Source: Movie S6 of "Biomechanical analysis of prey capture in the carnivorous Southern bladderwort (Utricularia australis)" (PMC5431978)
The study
The authors place single bladder traps of this aquatic plant in small water-filled cuvettes with live Ceriodaphnia dubia, a planktonic crustacean found among its natural prey, and film both at high speed. Traps are hollow, with flexible side walls and an entrance closed by a flexible door bearing trigger hairs on its outer face. Water is pumped out beforehand, leaving underpressure inside; touching a hair can set the trap off.

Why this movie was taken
It is one of 14 recordings (event 6) used to track the animal and the trap together. Unstained, transmitted-light greyscale, single side view through a stereo microscope; the trap entrance faces left and the door may be visible through the translucent walls. The trap was cut from the plant on a leaf fragment and glued to a needle. Recorded at 10,000 frames per second (0.1 ms per frame), played at 10 per second. No scale bar; the animal measures about 0.34 by 0.24 mm and the entrance is 0.72 mm high.

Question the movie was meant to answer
How do the animal and the parts of the trap move during an encounter, how fast, and where does the animal end up?

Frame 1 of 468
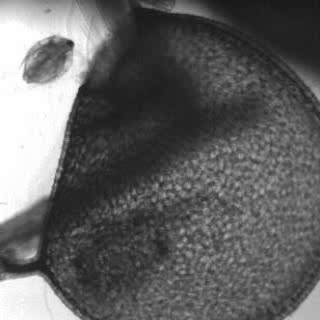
The system is an elastic suction trap facing a swimming crustacean. The bladder is a hollow, water-filled leaf organ whose thin, living walls show here as a mosaic of cells. From other work, glands pump water out, taking about 15–30 minutes to reset a trap in the related U. vulgaris (PMC4717191), so the flexible side walls bend inward and store elastic energy, while a curved door resting on a thickened threshold holds the seal. Deflecting a trigger hair probably destabilises the door: it buckles and swings inward, the walls spring outward, and water rushes in within milliseconds, before the door recloses. The recording, under 50 ms long, asks how door, walls and prey move during that sequence, and where the prey ends up.

The trap appears set and unfired. The Ceriodaphnia is still in open water just outside the entrance, its dark eye, and so its head, directed toward the trap, close to faint, hair-like structures that may be the trigger hairs or the trap's outer appendages. The dark bands across the bladder fit inward-curved walls overlying the dense entrance tissue, but the walls are seen face-on, so their depth, and hence the underpressure, cannot be read directly. The door itself is not clearly resolved. One frame cannot show whether the animal is swimming or has touched a hair.

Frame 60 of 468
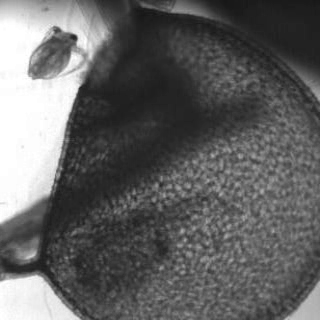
The prey drives the action here: the *Ceriodaphnia* is beginning to swing its swimming antennae forward, while the trap stays set. At the start, the near second antenna lies folded back along the carapace. Over about 5.9 ms its base and bend lift away from the body first while the tip trails near the rear, and the opposite antenna's base begins to rise beside the head. This fits a recovery stroke, in which trailing the branches probably lowers drag before the backward power stroke. The body advances only a small fraction of its length, perhaps coasting from an earlier beat.

The lifting antenna brings its bend close to the entrance, overlapping the faint hair-like structures in this view. It could soon touch a trigger hair, but a side view lacks the depth to show contact. The bladder's walls and shading hold steady and the animal is not drawn inward, so there is no sign that the door has opened or the stored energy been released.

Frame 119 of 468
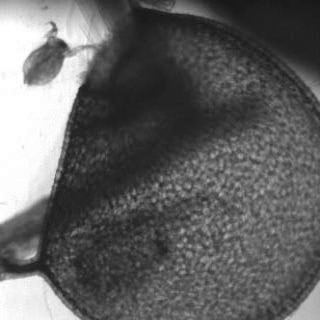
The *Ceriodaphnia* completes much of its recovery stroke, spreading both swimming antennae ahead of the next power beat, while the trap remains set. The near antenna unrolls from its base: its bend moves outward first, then the trailing branches sweep away from the carapace until the limb reaches almost straight toward the entrance. The opposite antenna rises beyond the head with its tip still curled.

The body barely moves at first, its earlier head-first drift having run out, then slips tail-first away from the entrance, covering roughly 0.06 mm over these 5.9 ms. Water drag on the forward-moving antennae probably pushes the body back. Pushing against the trap could also contribute.

The near antenna's tip now overlaps the entrance tissue and hair-like structures, so contact is plausible but its depth is unknown. The walls show no clear outward movement and the prey is retreating, so any touch has not yet produced visible suction.

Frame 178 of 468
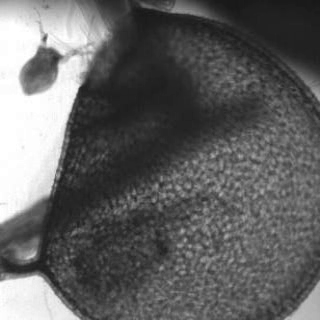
The *Ceriodaphnia* finishes preparing its swimming antennae for the next power beat while the trap stays set. The opposite antenna unfolds from its curled tip into a nearly straight limb carrying fine bristles. The near antenna stays reaching toward the entrance as its branches separate. Spreading branches and bristles probably enlarge the paddle before it sweeps back; that sweep has not clearly begun.

The body backs off by another 0.07–0.08 mm or so, most of it in the first half of these 5.9 ms, then almost stops. This fits recoil fading as antennal movement slows. The animal also turns, bringing both antennal bases into view beside the head, perhaps because the two limbs extend unequally.

The near antenna still overlaps the hair-like structures as the body recedes, which keeps a push against the trap or a hair contact possible. Neither the walls nor the entrance visibly move, and the prey is not drawn in, so any contact has not yet fired the trap.

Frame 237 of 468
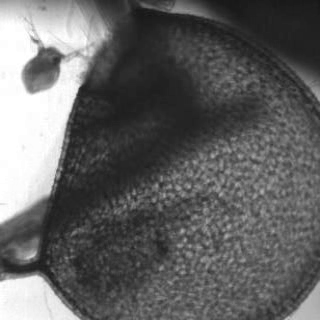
The *Ceriodaphnia* starts its power stroke, and the trap stays set. The opposite antenna swings back from its base, slowly at first and faster over the last 2–3 ms, tilting away from the entrance with its bristle-bearing branches parted. As it speeds up, the body stops retreating and moves back toward the trap by roughly 0.02 mm. This fits drag-based rowing: muscles pull the spread paddle back against the water, and the reaction pushes the body forward. The rear moves more than the eye, so the animal is also turning.

The near antenna has not clearly swept back and still reaches among the hair-like structures, its branches now more separated. It may be beating partly along the line of sight, or the trap's appendages may be hindering it; an uneven stroke would help explain the turn.

The walls and entrance remain still, and the slow advance follows the antennal beat, so swimming explains it without suction.

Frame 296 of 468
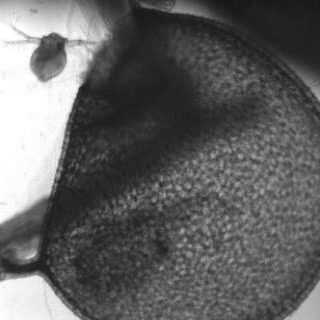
The *Ceriodaphnia* is now in full power stroke, swimming head-first past the still-set trap. The opposite antenna keeps swinging back until it points straight out from the head. The near antenna now clearly beats too: its base advances with the body while its tip stays beside the hair-like structures, so the limb swings back relative to the head. The two paddles end up spread to either side, a more even stroke than before.

The body gains roughly 0.08–0.10 mm in 5.9 ms, speeding up from about 10 to about 20 mm/s and levelling off late in the interval. Muscle-driven drag on both paddles probably supplies the thrust, though the near antenna's almost stationary tip could also be braced against trap appendages.

The animal's path runs roughly parallel to the entrance face, along its own body axis, rather than inward. With walls and entrance unmoved, this speed reflects swimming, not suction; any hair contact has not visibly opened the door.

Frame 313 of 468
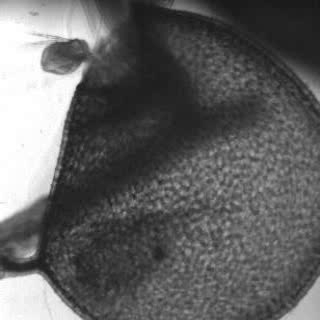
The trap has fired, and suction has taken over from swimming. Over roughly the first millisecond the *Ceriodaphnia* only swims on slowly; then, within about 0.1 ms, the entrance tissue beside its near antenna begins to deform, with a paler zone deepening into the bladder by roughly 0.07 mm in half a millisecond. This is probably the door bulging inward. The near antenna bends into this zone over the next few tenths of a millisecond, before the body is pulled, so water is already being drawn in.

In the last 0.3 ms the animal's head end jumps 0.11–0.16 mm to the entrance while its centre moves about 0.07 mm, averaging roughly 0.25 m/s, more than ten times its swimming speed. Its body swings by about 50–60° to go in head-first while the opposite antenna trails behind. Flow steepens toward the opening, so it probably pulls the nearer head and antenna harder than the rear, and turns the animal.

The whole trap also jerks about 0.015 mm toward its prey, perhaps in reaction to the water it accelerates inward. Because the side-wall mosaic shifts with it, the walls' own outward spring, which would release the stored elastic energy, cannot be separated here. The antenna among the hair-like structures is the likely trigger, though the contact itself is not resolved.

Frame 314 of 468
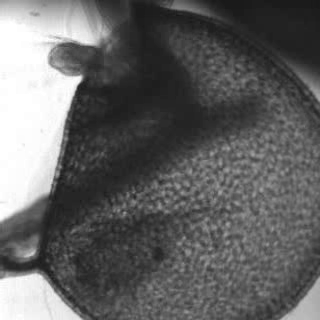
The trap's inflow is now carrying the *Ceriodaphnia* head-first into the entrance. In this single 0.1 ms step the rear of the carapace advances roughly 0.04–0.05 mm, or nearly 0.5 m/s, about twice its advance in the step before, so suction is still speeding the animal up. The head end probably moves farther, and now appears as a dark mass within the entrance outline, while the rear half remains in open water.

The visible body looks longer and narrower, probably because it is rolling in the flow, although faster inflow around the head may also stretch or squeeze its flexible carapace; blur at this speed could add to the length. The opposite antenna's bristles still trail beside the rear, dragged along rather than rowing.

The overlap with the pale entrance zone fits a door already folded inward, but its edge is not resolved. The side walls barely change in this step, although their continued recoil presumably drives the flow.

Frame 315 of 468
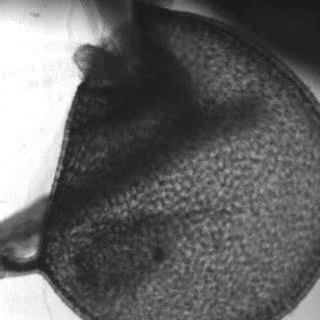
The inflow is still accelerating the *Ceriodaphnia* and has now pulled most of its body into the entrance. The rear of the carapace advances about 0.14–0.17 mm in this 0.1 ms, or roughly 1.5 m/s, about three times its speed in the previous step. That implies an acceleration on the order of 1,000 *g*, far beyond anything its antennae could counter.

Only the translucent rear end remains in open water. The body darkens the entrance zone that was pale a moment ago, and the trailing antennal bristles are no longer seen outside, so they have probably been swept in too. The remaining carapace looks blunter and tilted against the lower rim, which suggests the animal is still rolling, or pivoting on the entrance edge, though blur could distort its outline.

The speed probably rises because the rear has now reached the narrow opening, where flow converges and runs fastest. The side walls change little over this step, and the door edge stays hidden behind prey and dense tissue.

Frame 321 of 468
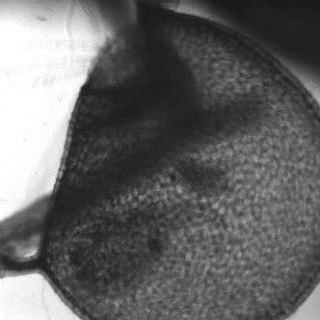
The trap has now captured the *Ceriodaphnia*: the inflow carries it through the entrance and into the lumen in about 0.6 ms. Nothing of the animal remains outside after the first 0.1 ms. It is then hidden behind dense entrance tissue, bulges from that tissue's inner edge about 0.2 ms later, and appears as a compact dark body behind the translucent wall.

Its speed probably peaks while hidden, at about 2 m/s on average, then falls to roughly 0.6–0.9 m/s as it emerges. This fits a jet that spreads and slows in the wider bladder. Its path curves deeper and downward, perhaps because the folded door or the threshold steers the flow. Its orientation is no longer readable.

The trap itself now recoils: its front and back edges both move about 0.02–0.03 mm away from the open water, perhaps as the incoming water is stopped inside. The side-wall mosaic moves with it, but by different amounts in different regions, so the walls are probably also deforming as they release stored elastic energy. The entrance zone is pale again, cleared of prey, but still as deep as the firing left it, which fits a door held open.

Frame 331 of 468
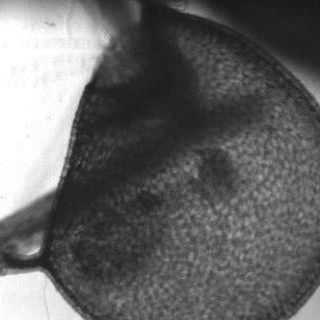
The captured *Ceriodaphnia* stalls just inside the lumen while the water around it keeps circulating. For about 0.6 ms its dark body hardly moves; then, in the last 0.2–0.3 ms, it starts deeper again at roughly 0.3 m/s, for a net advance of about 0.1 mm in 1.0 ms. It turns within the first 0.2 ms and later shows a broader outline, so it is tumbling. It may have left the jet's core, moved in depth, or caught briefly near the door.

The jet is not spent. A small particle appears deeper than the prey, travels inward at about 0.5 m/s, nearly stops within 0.5 ms and begins to turn back. A dark clump that lay low in the lumen before firing moves up toward the entrance tissue, speeding up from about 0.15 to 0.35 m/s; it is probably older trap contents. A jet rolling into vortices would explain these opposing paths and the prey's turning.

The trap's front outline shifts about 0.02 mm inward and its back a little outward, so the whole bladder is probably still recoiling or tilting on its mount while its walls relax. The pale entrance zone keeps its full depth, so the door has probably not begun to swing back.

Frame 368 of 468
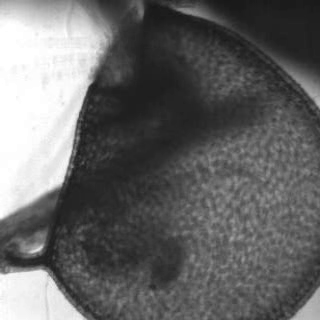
The jet's momentum is turning into one large circulation inside the lumen, and it carries the captured *Ceriodaphnia* around the back of the trap. The animal surges inward at roughly 0.9 m/s for 0.6 ms until its leading end leaves the view near the back of the bladder. There it turns, then sweeps along the lower side and back toward the front at about 0.6–0.8 m/s. It slows to 0.1–0.15 m/s beside the dark lower contents as viscosity and wall friction drain the flow. Its body rotates with the loop, and a dark dot, possibly the eye, trails and then points downward, so the animal is tumbling passively rather than swimming.

The door is probably starting to swing back. About 3–4 ms after firing began, the pale entrance zone, steady until then, narrows by roughly a fifth within a millisecond or so, then holds; it remains wider than in the set trap, so the entrance is probably still partly open. In another *Utricularia* trap the door also began to return about 3.3 ms into capture (PMC4717191).

The front outline moves back by another 0.02 mm or so while the lower back edge stays still, so the bladder is changing shape, probably as its walls relax, rather than simply recoiling.

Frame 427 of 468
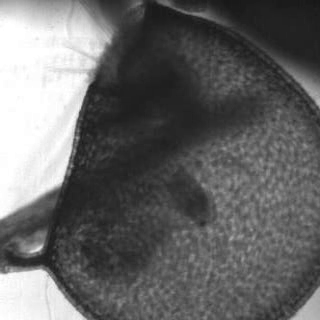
The trap's door probably completes its closure as the inflow fades. For most of this interval the pale entrance zone stays wider than in the set trap, as if the door were held partly open; then, over the last 1.3 ms or so, it narrows by about a third as a dark, curved form fills its inner side. In that same short time hair-like structures swing back into view outside the entrance and end up projecting clearly into open water, while the trap's outer bristles above them have stayed visible throughout. If these are trigger hairs, borne on the door's outer face, their return means the folded door is springing back to its convex, outward-bulging shape, about 11 ms after prey entry. A complete seal cannot be seen.

Inside, the *Ceriodaphnia* rides the weakening circulation up from the lower contents toward the middle of the lumen. It slows from roughly 0.1 to 0.05 m/s as viscosity damps the flow. Its dark spot, now convincingly the eye, swings through about 60°, and for most of the path the animal drifts tail-first without a visible antennal beat, so it is carried rather than swimming.

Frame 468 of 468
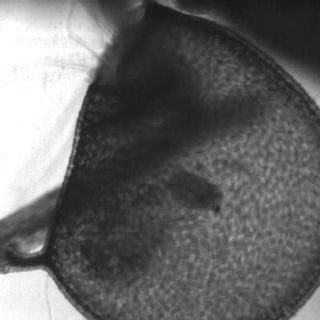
The trap has moved from fast suction to holding its prey. The hair-like structures stay outside the entrance, growing sharper and reaching slightly farther into open water, while the entrance and walls otherwise hold still. If these are the door's trigger hairs, the door has probably settled back into its outward-bulging closed shape, though the seal itself cannot be seen.

The *Ceriodaphnia* ends up free in the mid-lumen, about 15 ms after entry, its eye pointing toward the back wall. It is still turning: the body axis swings by about 20–25° as the eye moves roughly 0.13 mm and the rear shifts little. The eye slows from about 0.05 to 0.02 m/s, as expected if viscosity is damping the last circulation.

No antennal beat is evident, but the outside recovery stroke alone took over 15 ms, so this says little about injury. From other work, glands would next slowly pump water out to reset the trap, long after this recording ends.

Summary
The bladder is a hollow, water-filled trap: from other work, pumping stores elastic energy in inward-drawn walls, and a flexible door holds the seal until it is disturbed. For about the first 30 ms the trap stayed set while the *Ceriodaphnia* rowed beside the entrance. Its recovery stroke unfolded both swimming antennae, one of them among hair-like structures, and a power stroke beginning in the interval before 23.6 ms brought it to about 20 mm/s by 29.5 ms. From about 30.6 ms the entrance tissue deformed inward, probably as the door opened, and suction overtook swimming. The animal turned head-first, was wholly inside the entrance by about 31.5 ms and reached the lumen by 32.0 ms. It stalled there briefly, then a circulation carried it round the back of the trap and forward by 36.7 ms. The door probably swung partly back at about 34–35.5 ms, held, and closed between about 41 and 42.6 ms, when the hairs returned. At 46.7 ms the prey was still turning slowly in mid-lumen.

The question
Partly answered. The prey's movement is clear: it swam at 10-20 mm/s (frames 237-296), its rear reached nearly 0.5 m/s under suction (frames 313-314) and about 1.5 m/s at the opening (frame 315). A peak near 2 m/s is inferred while it was hidden (frames 315-321). It stalled, surged again to about 0.9 m/s and looped through the lumen (frames 331-368), ending free in mid-lumen (frame 468). Trap movement is known less directly. The pale entrance zone, which probably follows the door, deepens by about 0.1 mm in roughly 1 ms (frames 306-317), stays wide until about frame 345, narrows by a fifth by frame 355, and finishes narrowing by frame 427. The whole trap jerks about 0.015 mm toward the prey, then recoils farther back. Dense tissue hides the door edge and the face-on walls hide their depth. Hair contact, true door speed, wall expansion and sealing remain unmeasured.

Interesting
1. One antenna overlapped the hair-like structures for more than 15 ms before firing, which came during the power stroke. The trap may need a sufficient force or deflection, or contact may have come late. Confidence is low, because depth is unknown. Two-angle filming and calibrated hair deflections would test this.

2. The prey stalled near 32.5 ms, then surged and circled the lumen while the entrance apparently stayed partly open for several milliseconds more. Such looping has been proposed to keep prey from being flushed out, with trap and threshold shape setting the swirl (PMC4717191). The loop is clear and the two-step closure fairly so; the benefit is a guess. Tracer particles, and a view of the door edge in traps of different shapes, could test it.

3. A dark clump that already lay low in the lumen before firing moved toward the entrance tissue during inflow, speeding up to about 0.35 m/s. Firing may stir older contents and mix new prey with digestive fluid. Confidence is good for the movement and low for the function. Preloaded fluorescent beads or dye, followed through firing, would show mixing and any loss through the door.

